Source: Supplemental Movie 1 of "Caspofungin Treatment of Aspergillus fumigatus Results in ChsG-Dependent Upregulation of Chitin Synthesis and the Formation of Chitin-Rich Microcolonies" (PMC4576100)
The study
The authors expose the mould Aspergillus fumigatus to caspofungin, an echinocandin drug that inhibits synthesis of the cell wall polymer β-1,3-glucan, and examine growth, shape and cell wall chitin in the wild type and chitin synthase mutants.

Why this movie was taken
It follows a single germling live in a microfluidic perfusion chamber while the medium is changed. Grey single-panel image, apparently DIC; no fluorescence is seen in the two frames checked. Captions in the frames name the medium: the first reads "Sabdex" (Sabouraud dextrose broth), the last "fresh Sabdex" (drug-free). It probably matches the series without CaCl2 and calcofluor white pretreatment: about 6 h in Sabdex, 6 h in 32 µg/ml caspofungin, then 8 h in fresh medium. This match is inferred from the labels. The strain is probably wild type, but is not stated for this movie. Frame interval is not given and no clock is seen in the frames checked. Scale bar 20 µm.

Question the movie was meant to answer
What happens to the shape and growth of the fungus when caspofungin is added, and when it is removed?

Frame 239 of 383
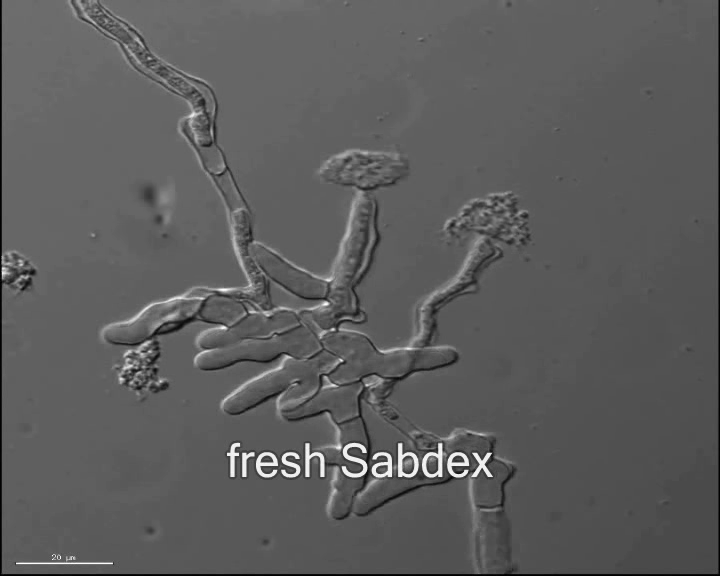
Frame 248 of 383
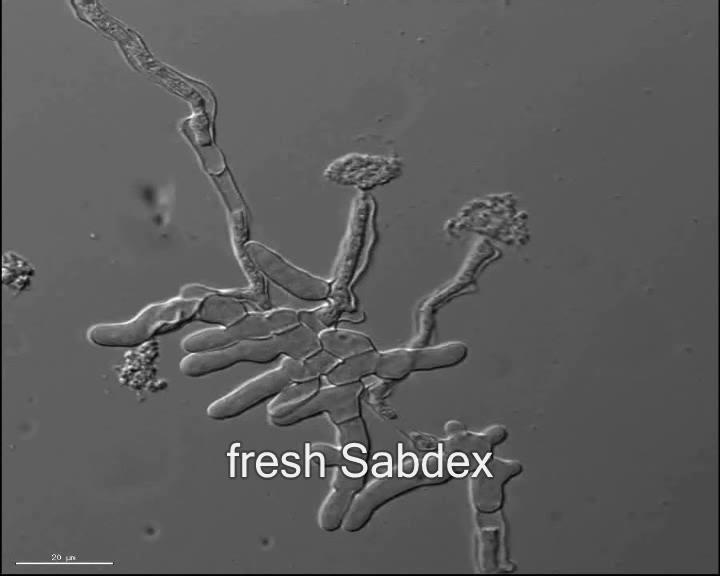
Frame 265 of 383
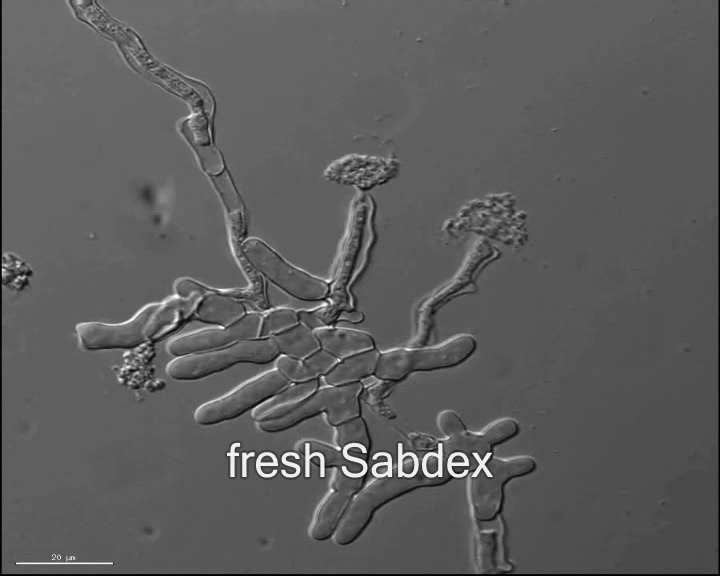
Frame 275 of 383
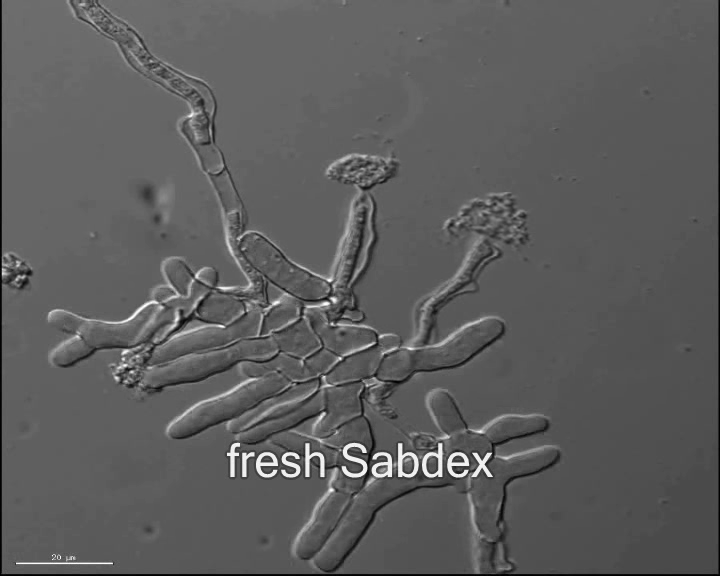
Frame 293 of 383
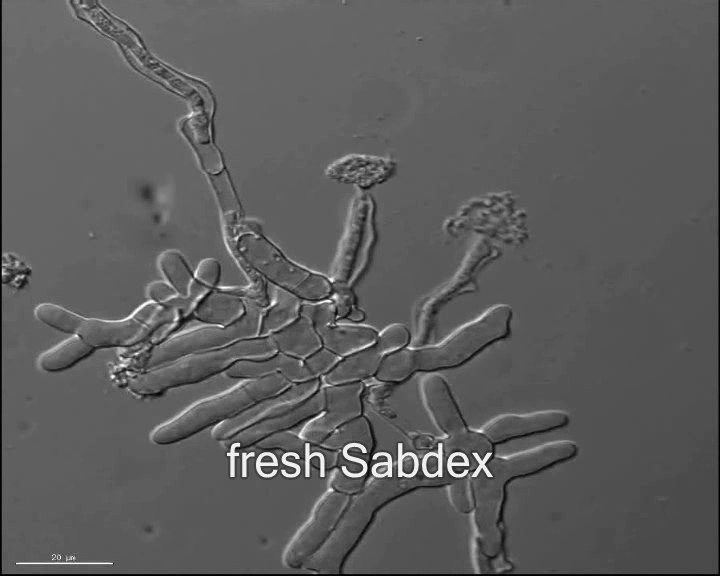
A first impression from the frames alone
Delayed wave of tip bursting after drug removal, following a lull. Seen: one long arm built in drug is burst in the first image after the caption changes. No clear new rupture is then visible until about frame 294-295, when a finger begun after washout bursts. A wave follows at 312-330, with losses to the end. Simple washout predicts most failures early and safer new tips. A lull and then a wave suggests something changes with time after washout, for example compensatory chitin fading before glucan synthesis is fully restored (inference). Residual drug, nutrients returning and raising turgor, crowding or light stress remain possible. Prolonged lysis after caspofungin washout is reported for Candida albicans, according to the notes; the two-phase timing here is the less expected part.

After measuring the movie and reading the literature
Fungal tips burst hours after drug removal
In one mould colony, after an antifungal drug was replaced by drug-free medium, two arms burst at about the time of the switch, visible tips then grew for about three hours with no burst seen, and from about 3.5 to 4.5 hours onward many old and new tips burst in a wave; whether drug removal caused the wave is untested.

The tests that would tie this wave to drug removal (a matched colony kept in drug, a mock exchange, an untreated colony, replicates) are not in the material, so the cause stays open. What follows is one colony.

When caspofungin is added, two thin side branches in view have burst by exposure 137; the colony then regrows as broad arms from older compartments. The movie repeats each exposure about nine times; matching 16 exposures to 8 h gives about 30 min each, in agreement with Fig 1A. I scored every visible tip at each exposure.

The first reader's pattern is there. Regrown arms in drug did not burst in about 48 tip-intervals. At the first exposure in fresh medium two arms had burst, one of which the reader missed. Over the next five exposures 0 of about 69 tip-intervals ended in a visible burst, while arms lengthened, forked and put out fingers. One new finger burst at 294 (3.5 h), none at 303, and from 312 to 368 (4.5-7.5 h) about 26 bursts or collapses fell in about 105 tip-intervals, some at every exposure. A constant hazard per tip fits badly (p about 1e-6; 0.007 if only ten wave events are accepted), though the split was made after looking and neighbours are not independent. Tips born in drug and after it failed together, which points to time or surroundings, not tip age. Against this, an automatic texture measure did not independently confirm the wave, and some free tips survived.

Lasting drug injury with fading compensation fits: growth stayed slow, 2.5-4.6 um per 30 min, and Candida continues to lyse for 5 h after wash-out and makes normal-chitin buds after removal. Nothing here measures drug, chitin or glucan. The strongest rival is that this colony would have burst anyway: in sm3, microcolony tips shed debris late with caspofungin present, possibly after nikkomycin Z was added. The only other wash-out movie, sm2, shows no late burst, with few tips. The two early bursts may reflect the medium exchange, since sm2 also lost a tip close to the switch.

The paper's Fig 1A displays the late burst tips, but the text read speaks of new growth, septa and intrahyphal hyphae after removal, not of bursting then. Known work reports repeated lysis in drug and rapid recovery of intact A. fumigatus cells on removal; I found no report of a lull followed by a wave. I judge it a real event in 1 of 1 untreated-before-drug colony, a new case of continuing echinocandin lysis, with removal as its cause unproved.

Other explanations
1. Ordinary, clustered caspofungin lysis that would have happened anyway as the microcolony matured (about 35%). For: frequent or repeated lysis in echinocandin-held colonies is known; sm3 tips shed debris late with caspofungin present, though possibly after nikkomycin Z was added. Against: 0 bursts in about 117 regrown-tip intervals (48 in drug, 69 in lull) before about 26 in 105; but this is one colony with no drug-held control at this magnification.
2. Crowding, local nutrient or pressure change, or shared failure of connected compartments (about 12%). For: the wave starts when the centre is packed, and adjacent compartments collapse together. Against: free outer tips such as the left fork and right-fork branch go among the first, while another free tip survives.
3. Osmotic or flow shock (about 6% for the wave). Plausible for the two bursts at 239 and the one near the switch in sm2. A water rinse is captioned before the drug at 110-127; none is captioned before fresh Sabdex. It does not explain a wave 4-5 h later unless flow changed unrecorded.
4. Light or age damage independent of drug (about 5%). No untreated control.
5. Counting artefact from more tips or hidden apices (about 2%). Tips at risk rise only from about 11 to 21.

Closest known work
Nearest opened: PMC12884456 (passages), microfluidic caspofungin imaging. Same: C. albicans yeast keep budding and lysing for 5 h in drug-free medium; resuscitated A. fumigatus tips lyse again. Differs: the A. fumigatus relysis is in drug, and the Candida lysis is described as steady. Left as new: late tip bursting after wash-out in A. fumigatus with a lull before it, in one colony.
PMC3334906 (opened, passages): A. fumigatus moved off echinocandins; intact cells recover rapidly, lysed cells do not. No late lysis in the passages read.
PMC5872308 (opened, passages): review; frequent lysis in drug-held microcolonies; removal increasing killing in a time-kill assay. No A. fumigatus tip timing after removal.
PMC8729787 (opened, passages): normal-chitin buds after removal in C. albicans.
PMC11069582 (opened, passages): repeated apical lysis during treatment.
PMC9127807 (opened, passages): fluorescent echinocandins at cell surface and vacuole in Candida; not a wash-out test.
PMC13321839 (opened, keyword hits only): no wash-out passage found.
PMC9239232 (opened, no keyword match): nothing usable.
Cited in the review, not opened: Loiko and Wagener 2017; Moreno-Velasquez et al. 2017. Both study drug-held A. fumigatus lysis and could hold clustered late lysis.

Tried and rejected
Raw frame differences as a burst detector: dominated by growth and exposure changes. Granular-texture area: peaks at 165 without tip rupture and is not raised at 321, where the hand score is highest, so it fails as confirmation. Tip width as a readout of residual drug: pre-drug hyphae span 2.4-4.7 um, after wash-out 4.2-5.7 um, not discriminating. Rising tip number as the whole explanation: rejected by the per-tip score. Fixed time-to-burst per tip: disfavoured, tips of different ages fail together. sm2 as a replicate: no late burst, too few tips. Searches for delayed lysis after echinocandin removal in Aspergillus found none; titles and abstracts of open papers only.

